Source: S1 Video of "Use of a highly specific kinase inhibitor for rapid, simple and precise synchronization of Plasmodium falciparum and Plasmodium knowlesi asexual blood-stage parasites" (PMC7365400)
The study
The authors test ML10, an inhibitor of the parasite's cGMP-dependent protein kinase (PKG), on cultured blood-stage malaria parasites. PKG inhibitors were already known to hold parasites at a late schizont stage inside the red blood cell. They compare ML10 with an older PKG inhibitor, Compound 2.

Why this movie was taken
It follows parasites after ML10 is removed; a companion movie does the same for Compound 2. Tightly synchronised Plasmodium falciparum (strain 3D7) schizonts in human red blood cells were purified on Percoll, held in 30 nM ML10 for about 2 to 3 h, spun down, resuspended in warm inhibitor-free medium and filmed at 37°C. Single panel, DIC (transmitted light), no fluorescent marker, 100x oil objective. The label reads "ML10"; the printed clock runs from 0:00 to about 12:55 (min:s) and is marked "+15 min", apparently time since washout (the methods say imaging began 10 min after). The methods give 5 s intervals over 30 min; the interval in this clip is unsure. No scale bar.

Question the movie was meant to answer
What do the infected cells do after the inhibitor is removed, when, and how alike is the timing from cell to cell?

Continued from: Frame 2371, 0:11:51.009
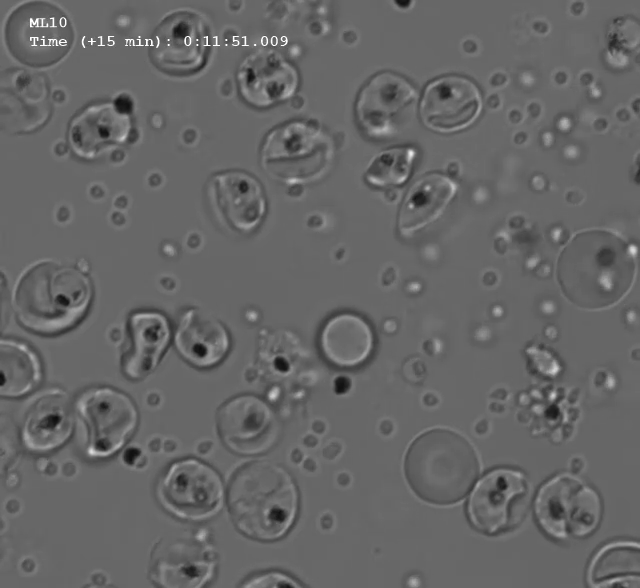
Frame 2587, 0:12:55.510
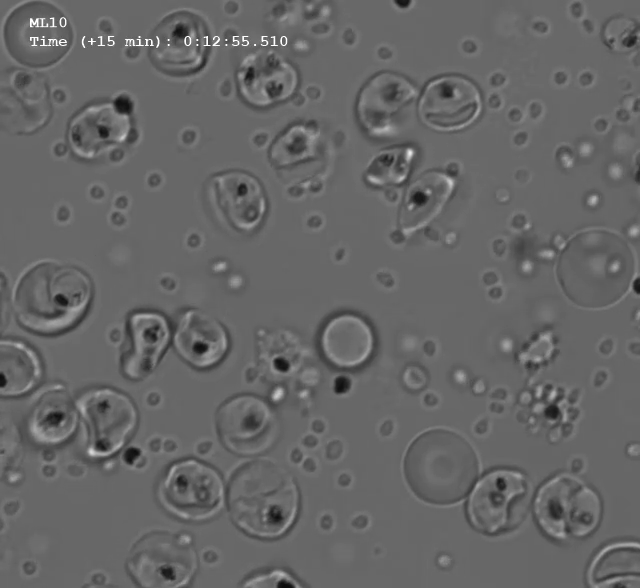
No ninth schizont passes the egress gate by the end of the movie, about 28 minutes after washout. All eight clear exits fell within about four and a half minutes, and none has followed in the last four. This suggests that parasites already mature under ML10 formed one reasonably synchronous cohort once PKG was freed. About two dozen infected cells stay closed, probably immature or damaged, though a later release is possible. The upper-centre parasite's pale host narrows and broadens reversibly, so it is still turning rather than opening.

The hemozoin clump lying over the ghost drifts to its edge and then clear of it, confirming that it was outside. A second probable merozoite appears at the opposite tip of the lemon-shaped host at about 12:04, with a third close by, and stays. Like the first, it resembles the many freed merozoites now lying still on open glass, so contact with the host is probably incidental, and I see no invasion. The lower-right brood remains clustered. Nearby, the pigment-free mass keeps the evenly spiked rim it has shown since it settled, as a crenated red-cell fragment might; its identity is unproven.

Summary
Mature *P. falciparum* schizonts wait behind two membranes, the vacuole's and the red cell's. In other work, PKG starts the calcium release and proteolysis that open both, and ML10 holds parasites upstream of this. Here the schizonts stayed closed from about 15 to 19.5 minutes after washout, with most apparent shape changes explained by whole cells turning. Eight infected cells then released their merozoites: four between about 4:27 and 5:33 on the clock, four between 7:15 and 8:48. They followed one sequence. A smooth, angular or scalloped mass became a compact cluster of sharply separate merozoites, and rupture came mostly about 10 to 25 seconds later, itself taking a few seconds; the first cell rounded more gradually. In other DIC work, sudden merozoite visibility marks vacuole rupture (PMC8167364). One pale host's outline could be followed around its separated merozoites until it failed, supporting vacuole first, host second. Merozoites mostly dispersed and hemozoin stayed in clumps. About two dozen infected cells remained closed at 12:55, and I saw no invasion.

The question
The movie answers this partly. After ML10 removal, mature schizonts burst and freed merozoites, with eight clear exits between about 19.5 and 24 minutes after washout. Compare 2:33, with no certain release, 5:09, after three, 7:15, after four, and 12:55, after all eight. Among responders the timing is fairly alike, spanning four and a half minutes in two bursts. The wait before the merozoites separate varies by minutes, the step from separation to rupture by seconds, so most of the spread arises upstream. Across all infected cells timing is not alike, because most never opened; immaturity or damage is likely but unproven. In the companion Compound 2 film, with the same clock label, the first brood opens at about 1:36 and others follow over several minutes, after a similar bead change in that first cell. One field each cannot show that the drugs differ. This film starts after washout, ends at about 28 minutes and has no untreated control, so early or late exits and the cause of the delay cannot be judged.

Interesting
1. Two parasites sharing a host left together, at about 4:28 and again at 8:46. In the second pair both lobes separated into merozoites within about two seconds. They may share one vacuole, or one parasite's proteases may open the other's. I am fairly sure of joint release but not of the cause. Separate vacuole-membrane markers in doubly infected cells would show whether two vacuoles break independently.

2. The step from separated merozoites to rupture was short, about 10 to 25 seconds in most cells. With fluorescent vacuole markers, natural egress took about six minutes from vacuole breach to release (PMC11731718). Either washout from a late arrest shortens the step, or bead separation marks late dismantling of the vacuole rather than its first breach. I am sure of the interval only. A vacuole-membrane reporter filmed together with DIC after washout would decide.

3. The lower-right brood opened by 4:57 but was still clustered around its hemozoin at 12:55, while others scattered. Incomplete surface processing or adhesive membrane remnants could hold it together; sticking to glass is a simple alternative, since many freed merozoites came to rest there. I am sure of the clustering only. Labelling host membrane and processed MSP1, and filming on non-adhesive surfaces, would separate these.

